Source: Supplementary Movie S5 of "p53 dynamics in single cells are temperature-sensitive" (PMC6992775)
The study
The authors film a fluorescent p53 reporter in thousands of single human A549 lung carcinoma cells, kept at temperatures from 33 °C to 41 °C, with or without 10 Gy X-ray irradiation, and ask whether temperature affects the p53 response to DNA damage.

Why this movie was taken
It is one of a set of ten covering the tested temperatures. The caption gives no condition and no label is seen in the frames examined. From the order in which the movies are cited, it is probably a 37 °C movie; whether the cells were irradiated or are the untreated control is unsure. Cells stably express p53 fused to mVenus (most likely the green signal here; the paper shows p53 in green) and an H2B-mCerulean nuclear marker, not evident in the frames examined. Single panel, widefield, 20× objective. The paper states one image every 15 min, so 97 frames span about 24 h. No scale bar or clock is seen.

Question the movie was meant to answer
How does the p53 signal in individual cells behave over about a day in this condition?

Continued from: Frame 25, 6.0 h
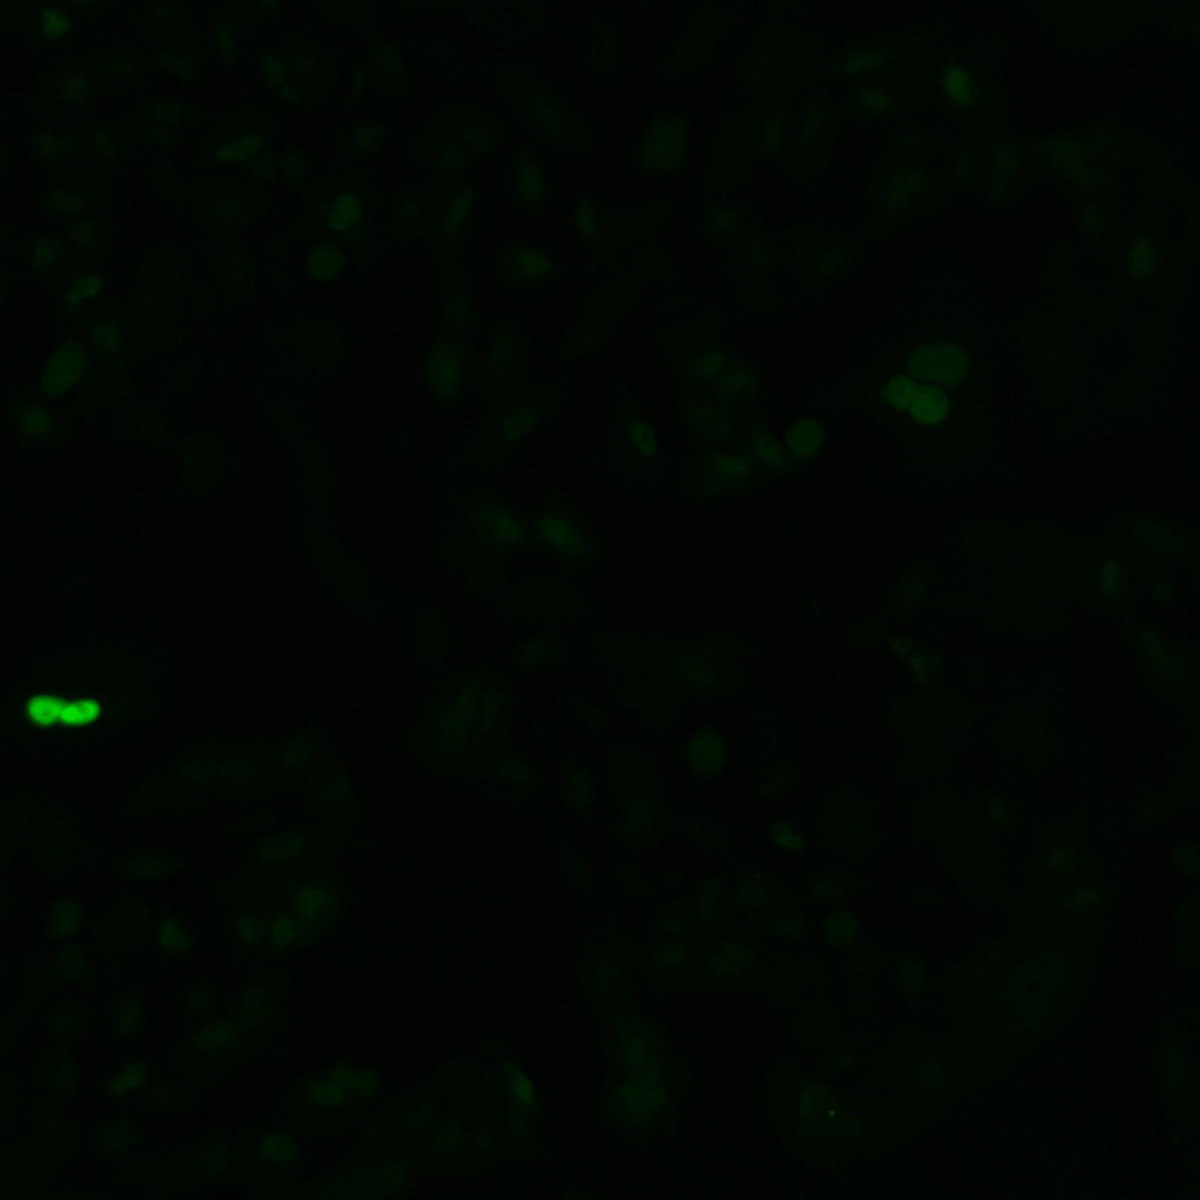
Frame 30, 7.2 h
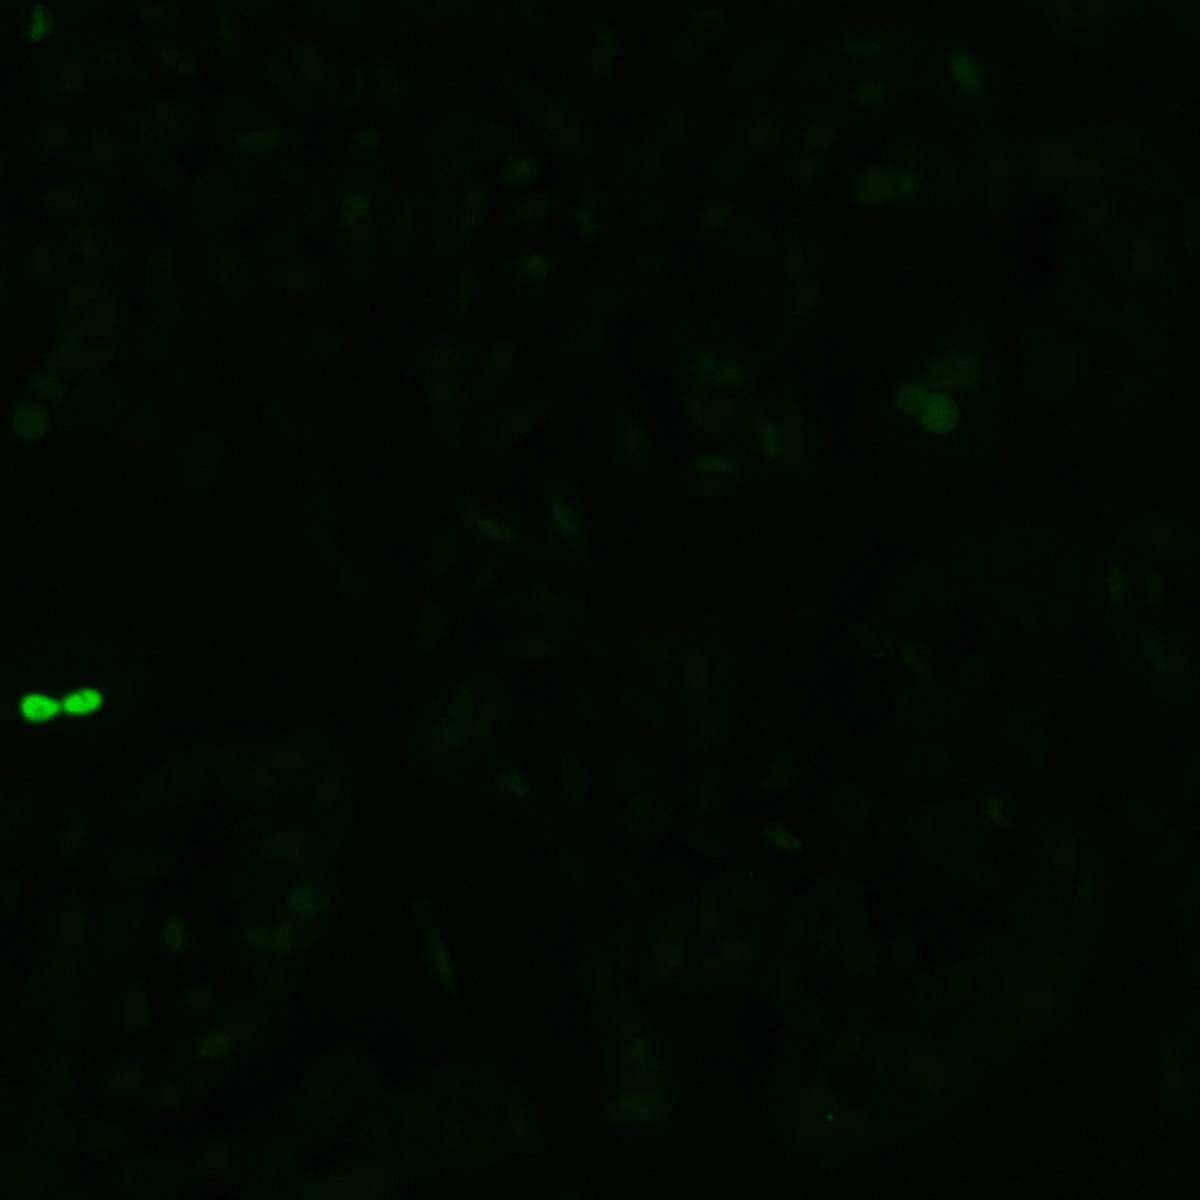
The bright pair is still accumulating p53, though only slowly: as the two nuclei pull apart and lose overlap at their junction, their total signal rises by about a tenth. The brightest parts now sit at the detector's ceiling, so a further rise there would be partly hidden. The left nucleus tapers toward its partner, with only a faint link between them. Two attached sisters or a chromatin bridge could look like this, but the single faint cytoplasm around both still leans toward one binucleate cell.

The multinucleate cell's nuclei dim modestly after their second peak, so this pulse ends much shallower than the first.

Elsewhere p53 stays low and division continues. Rounded cells near the left edge, left of centre, at lower left and right of centre each become two bodies by 6.5–6.8 h, and an upper disc probably does so by 7.2 h, still favouring an untreated culture.

A lone cell crawls through the lower gap, looking brighter when compact (6.5–6.8 h) and fainter when stretched again, so its brightness probably follows cell shape rather than p53 turnover.

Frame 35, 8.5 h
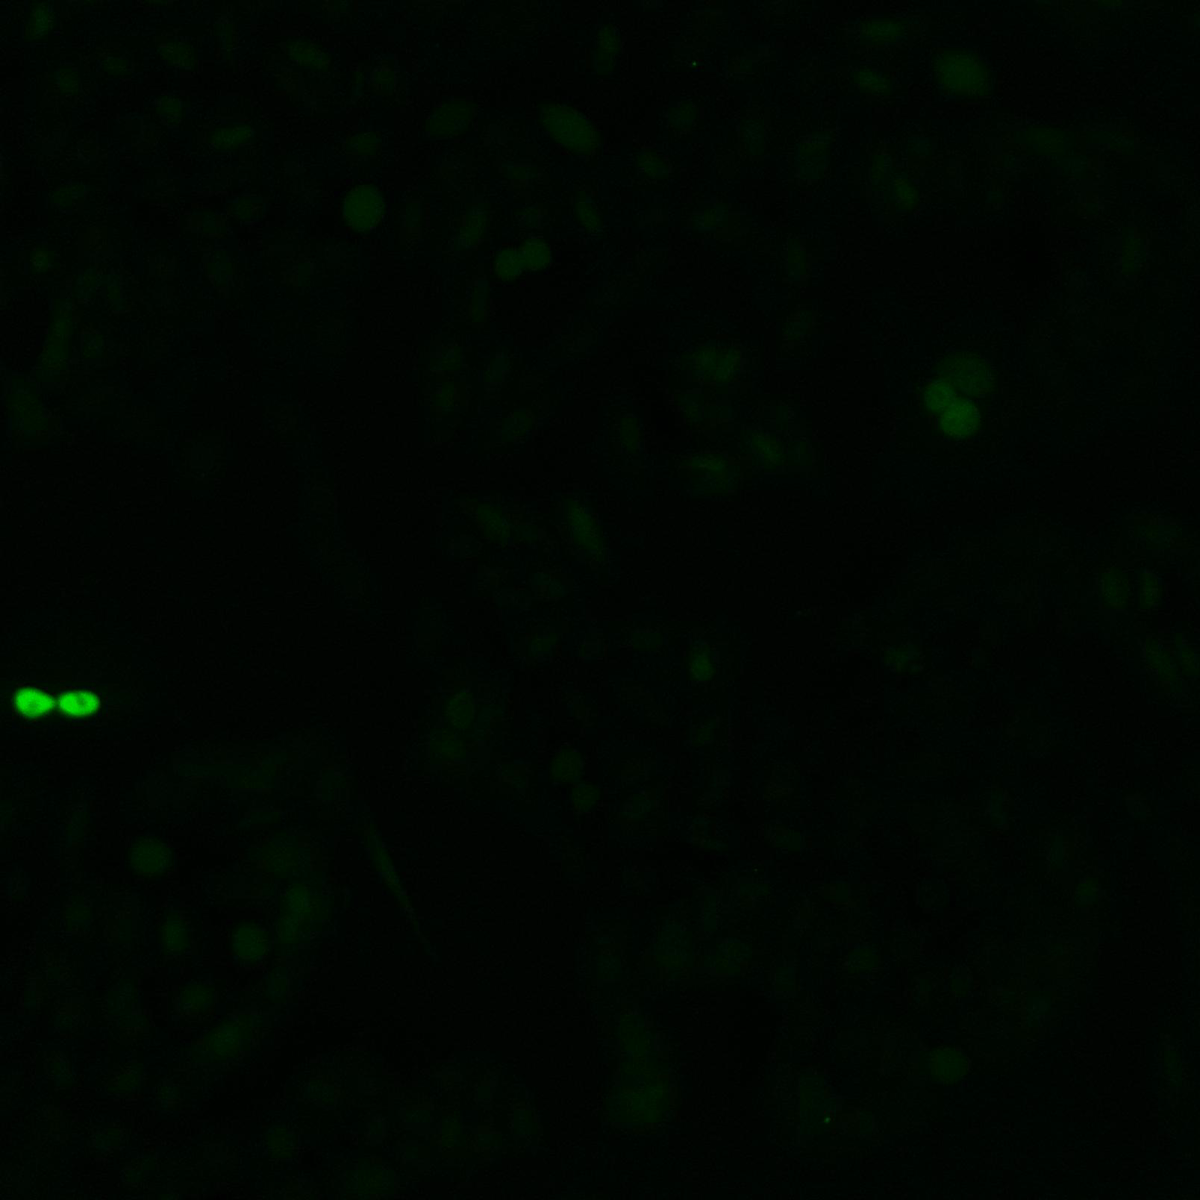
The population keeps dividing without mobilising p53. Rounded cells at the left edge, lower left, two upper sites and near the centre each split into two bodies between 7.5 and 8.5 h, usually within 15–30 min of looking fully round, and new discs appear at lower left, upper left and lower right by 8.5 h. A lasting G2 block would have stopped this steady supply of mitoses, so an untreated culture remains likeliest.

The large cell right of centre does not take part. Its three smooth nuclei neither divide nor condense, and they sit in one flat, faint cytoplasm, so this is probably an interphase multinucleate cell rather than a clump of rounded ones. Its p53 signal turns up again, beginning a third, gentler rise.

The bright pair holds p53 high without a clear further gain, so synthesis and degradation may be near balance, although saturation could hide small changes. Both nuclei keep their nucleolus-like dark patches and show no mitotic rounding.

The crawling cell stretches into a thin spindle and fades, again as expected from thinning.

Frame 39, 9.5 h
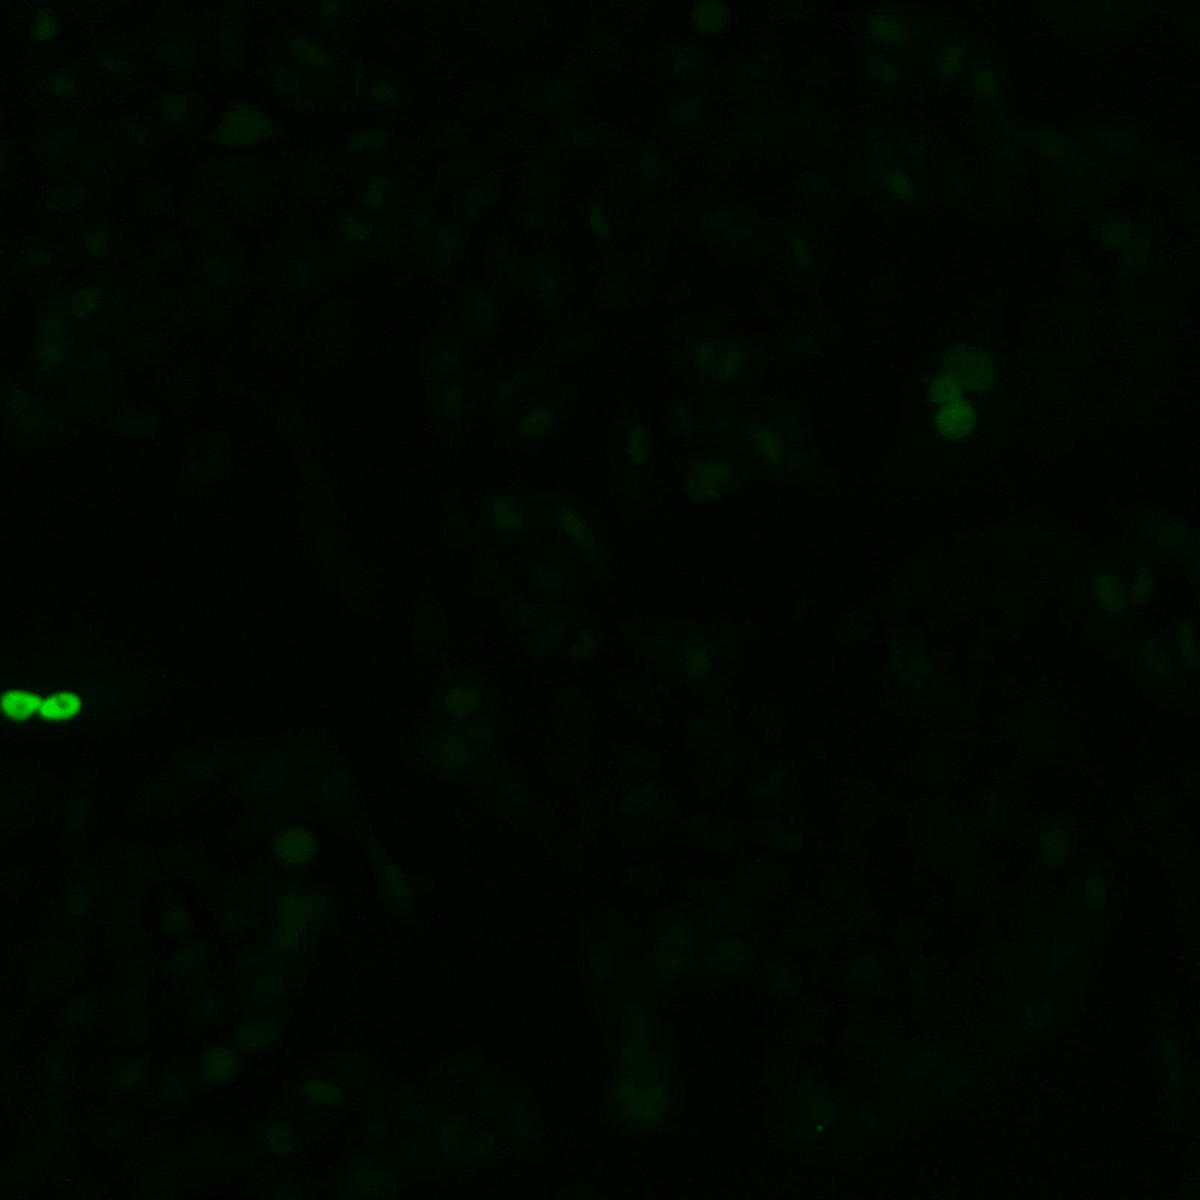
The population continues to divide while p53 stays low. Around ten cells split in this hour: both upper discs and the lower-right disc become two bodies by 8.8 h, and the lower-left island yields several divisions. Two cells there are elongated at 9.2 h and form two bodies along that same axis by 9.5 h, as expected when anaphase stretches the cell before cytokinesis. Another cell at the island's edge rounds by 9.5 h. The new daughters again fade quickly, so mitosis and its exit provoke no visible p53 surge, and the untreated reading holds.

The bright pair keeps p53 high with no clear gain or loss, which strengthens the near-balance interpretation. Its nuclei migrate together toward the left edge and close their gap until they touch. Parting and rejoining while travelling together suggests a mechanical connection, so one binucleate cell gains further ground, though adherent sisters would behave alike.

The multinucleate cell's nuclei continue their third rise in p53 signal, by roughly a tenth, without rounding, condensing or separating.

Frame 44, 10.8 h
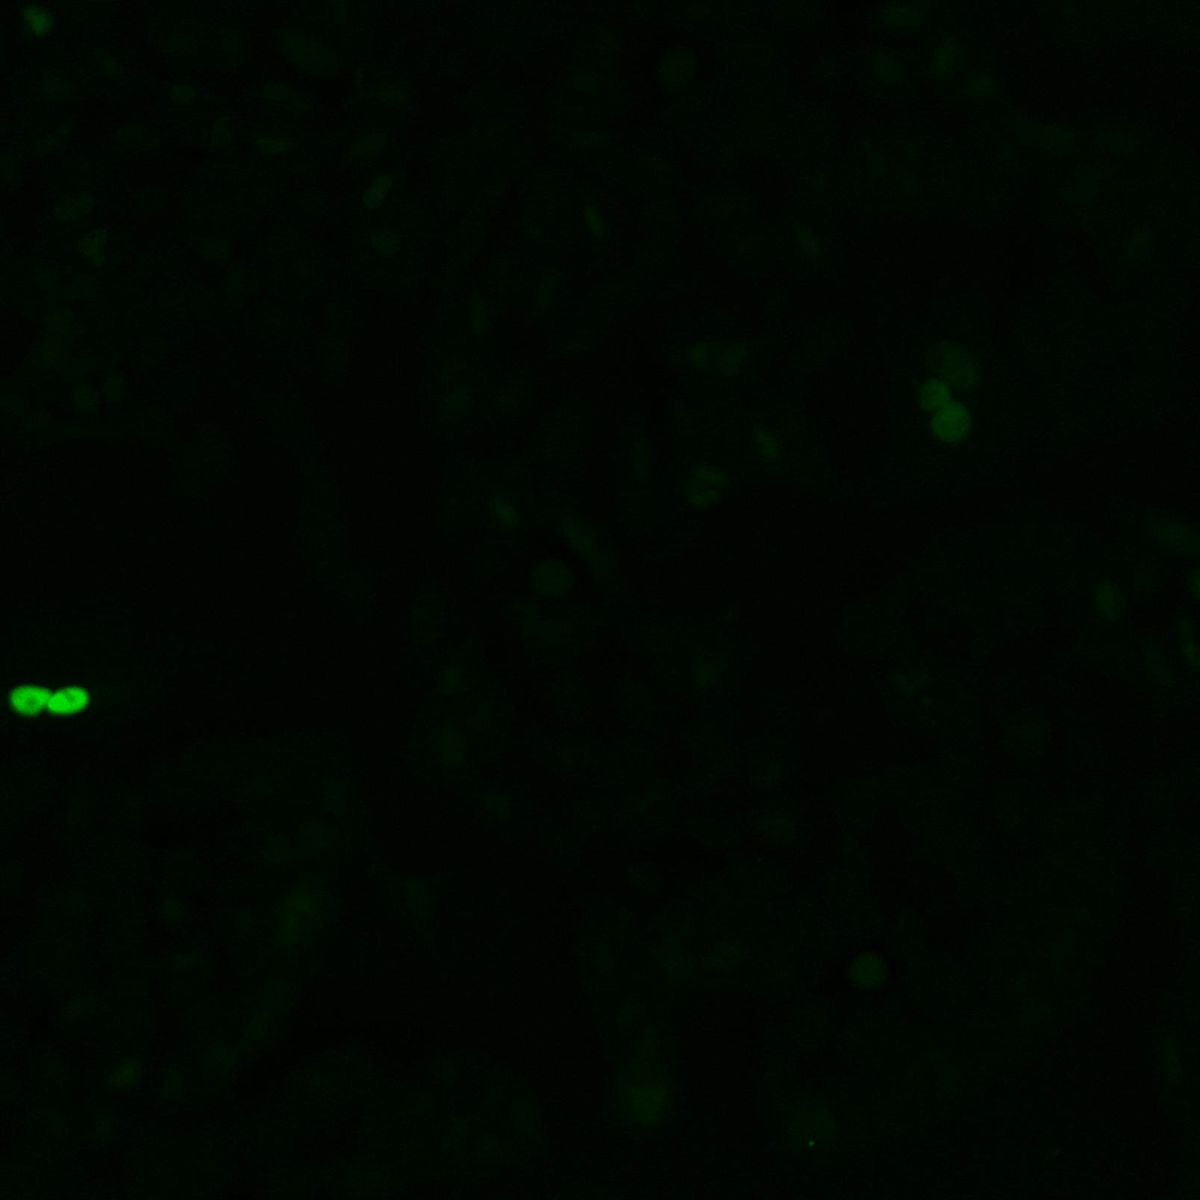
The culture keeps cycling without raising p53. The rounded cell at the edge of the lower-left island splits by 9.8 h and its daughters have nearly faded into the layer by 10.0 h; an upper-left cell follows by 10.0 h, and its neighbour and an upper-right cell probably divide by 10.2 h. Cells at the right also appear to divide by 10.0 h. Few rounded cells remain around 10.5 h, but three new discs at 10.8 h suggest that mitotic entry continues, so this lull is probably chance in an unsynchronised culture rather than a checkpoint arrest.

The bright pair holds p53 near its plateau, with no pulse-like fall and no mitosis. The right nucleus becomes about a tenth brighter than the left, which stays steady; overlap could cause this without a real difference in p53. The nuclei touch or overlap more and shift together, again fitting a binucleate cell without excluding attached sisters.

The multinucleate cell crests near 9.8 h, again about 4 h after its previous peak, and its nuclei then dim by nearly a fifth. A third pulse, riding on a raised baseline, explains this better than dying cells.

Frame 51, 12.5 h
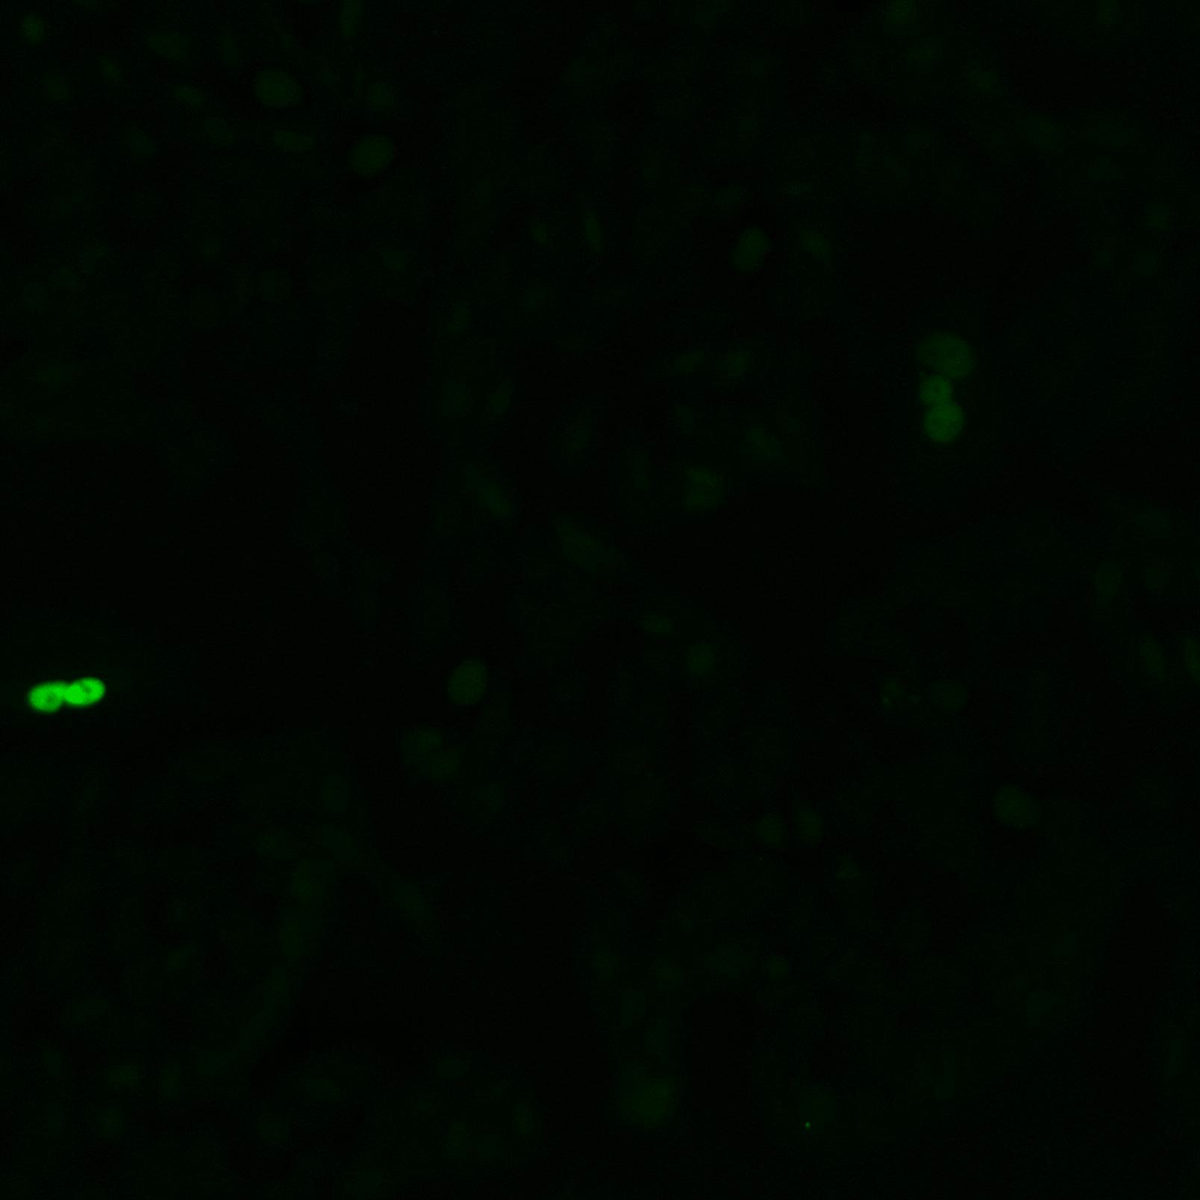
The culture is still cycling with p53 low, and renewed mitotic entry supports reading the earlier lull as chance. The lower-right disc divides by 11.0 h, and the central one does too. Left of centre, a cell that is round at 12.0 h forms two daughters by 12.2 h, while its neighbour above swells into a disc by 12.5 h. Another cell right of centre rounds by 12.2 h and splits by 12.5 h, when fresh discs stand among the upper cells. More than twelve hours without a shared p53 pulse or a halt in division keeps the untreated control likeliest.

The bright pair still holds p53 near its plateau, so whatever sustains it has not been reversed by MDM2 feedback. Its nuclei turn back from the left edge together, staying in contact and keeping their probable nucleoli. The brightest zone is again at their junction, where overlap adds signal.

The multinucleate cell passes a shallow low near 11.2 h and its nuclei brighten again, by nearly a fifth, entering a fourth rise. The pair stays level meanwhile, so each cell seems to run its own p53 dynamics.

